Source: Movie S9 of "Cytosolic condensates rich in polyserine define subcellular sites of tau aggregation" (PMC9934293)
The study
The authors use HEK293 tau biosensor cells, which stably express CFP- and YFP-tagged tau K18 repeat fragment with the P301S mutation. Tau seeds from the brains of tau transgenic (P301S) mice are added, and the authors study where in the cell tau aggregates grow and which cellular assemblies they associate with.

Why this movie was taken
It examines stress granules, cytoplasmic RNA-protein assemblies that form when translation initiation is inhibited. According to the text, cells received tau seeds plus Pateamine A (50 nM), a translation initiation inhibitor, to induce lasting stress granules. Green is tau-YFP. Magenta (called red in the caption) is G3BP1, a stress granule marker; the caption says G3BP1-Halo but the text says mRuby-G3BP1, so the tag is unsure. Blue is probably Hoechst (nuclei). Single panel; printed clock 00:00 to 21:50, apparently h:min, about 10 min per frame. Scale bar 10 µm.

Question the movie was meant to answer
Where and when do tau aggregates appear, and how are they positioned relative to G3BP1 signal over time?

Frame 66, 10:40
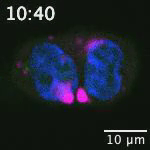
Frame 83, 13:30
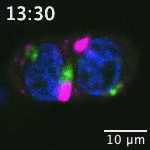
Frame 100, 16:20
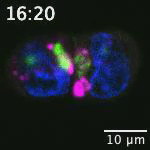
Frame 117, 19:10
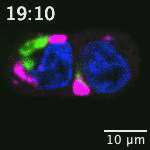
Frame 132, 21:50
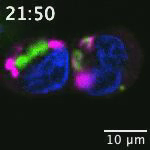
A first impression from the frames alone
G3BP1 caps both ends of the tau rod but leaves its sides bare. Seen: one cap follows the rod end from about 17:20. Small G3BP1 bodies gather near the outer end from about 17:00, form elongated bodies by 18:30 and a curved one against the tau by 19:10. Both ends carry G3BP1 at 20:20-21:50, with almost none on the long sides. Inference: rod ends may be stickier for granule material, for example because they are newer tau, expose RNA, or differ in fibril packing. Alternatively the granules are simply squeezed into the free space at the ends by the nucleus on one side and the plasma membrane on the other.

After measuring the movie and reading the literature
Stress granules sit at tau rod's two ends
In one cell, two stress granules rest against opposite ends of a long tau clump for about two and a half hours, but only after two tau clumps met to form it, and one granule had earlier lain along the side, so whether the ends themselves attract granules is untested.

This rests on one rod, one cell and two granules. A cause for the end contact could not be tested, and a free-space explanation did poorly: random placement of touching granules gave opposite-end contact in only 0-13% of trials.

The late picture is real. From 19:20 both ends of the tau rod touch G3BP1 in 8 of 8 sampled frames, while the long sides carry 0-2% contact; this survives four threshold choices. The same measure finds side contact in earlier frames and in Movie S10.

The history narrows the claim. The rod is not one fibre that recruited granules to its tips. A main tau body lay between the nuclei with a large granule already against it by 14:20. It swung round the left nucleus, and at 16:40-17:10 that granule lay along its long side. A second, small tau body lay further out. The two came together and appear as one at 19:00. End-only contact at both ends is present in 0 of 10 sampled frames before the join and 5 of 7 after it. The sides are bare only from about 18:20.

Three results speak against a pure joining-plus-space account. Opposite ends are rare by chance. Small granules touched the outer end of the main body before the join in all 4 sampled frames with two contacts. And the outer granule first lay across the gap between the two tau bodies before settling on the far face of the small one by 18:40. Crowding still plays a likely part: the nucleus is 0.2-1.6 um from the rod while touching granules are 2.1-3.2 um across, and the outer strip of cytoplasm fades over 2-3.5 um, though that edge is uncertain.

Movie S10, the only other G3BP1 movie, shows no end preference (ends 0.45 and 0.16, sides 0.28), and Fig. S4A shows a G3BP1 crescent round a compact aggregate. I favour docking to tau surface in general, with end position set by history and crowding (65%); selective ends remain possible (about 12-15%).

The paper reports surface docking and arrows this inner cap at 17:20, but stops before the join and does not discuss ends. It calls docking transient; here some granule touches the main body in 46 of 47 frames. A follow-up by the same group repeats that plain stress granules do not colocalise with tau. What is left as new is a two-ended arrangement in one cell. Three-dimensional imaging of many elongated tau bodies would settle it.

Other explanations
1. Rod ends are stickier (newer tau, RNA, fibril packing): about 15%. For: 8 of 8 late frames two-ended; opposite-end placement rare by chance (0-13%); main body's outer end touched before the join in 4 of 4 two-contact frames. Against: 2 granules in 1 cell; inner granule on the side or mixed in 9 of 10 pre-join frames; no end preference in S10; Fig. S4A crescent round a compact aggregate; the end of a joined clump is not a fibril end. Tests needed and not possible here: many elongated bodies, 3D, marked new ends, RNA label.
2. Confinement with no adhesion: about 12%. For: narrow gaps. Against: opposite-end chance only 0-13%; contact with some granule in 46 of 47 frames here and 59 of 73 in S10.
3. Depth or display artefact (G3BP1 above or below the plane, saturation, codec): about 8%. For: one plane; raised red in the innermost fifth of the rod. Against: stable to four thresholds; elsewhere red/green matches isolated tau.

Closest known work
Nearest: PMC9934293 (source; passages and Fig. S4 opened): same cell, docking reported. Left as new: only the two-ended arrangement after the join, in 1 cell.
PMC12926022 (same group, opened): repeats G3BP1, Pateamine A and tau biosensor cells; plain stress granules do not colocalise with tau and tau starts apart from them, unless G3BP1 is fused to polyserine. In vitro, polyserine assemblies decorate the fibre surface. No end contacts found in the passages read; its movies were not available.
PMC10404690 (passages): MAP2 caps K18 tau fibril ends by immunogold; one protein on nanometre fibrils, not granules on a clump.
PMC7554625 (passages): stress-granule protein co-localisation depends on tau seed type; no ends.
PMC12642510 (passages): aggregates prolong stress granules by chaperone competition; no end positioning in passages read.
Six searches gave no report of end-selective contact.

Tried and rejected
My first draft said chance gives this pattern about 30% of the time. That squared the single-granule rate and wrongly counted two granules at the same end; the direct opposite-end test gives 0-13%, so the claim is withdrawn. I also said each cap came with its own tau body; checks do not support that for the outer granule. Placement not conditioned on contact gave 0-2% in most frames but mostly tests whether granules touch tau at all. Frames as independent samples: rejected. First null script failed on a library attribute and was rerun.

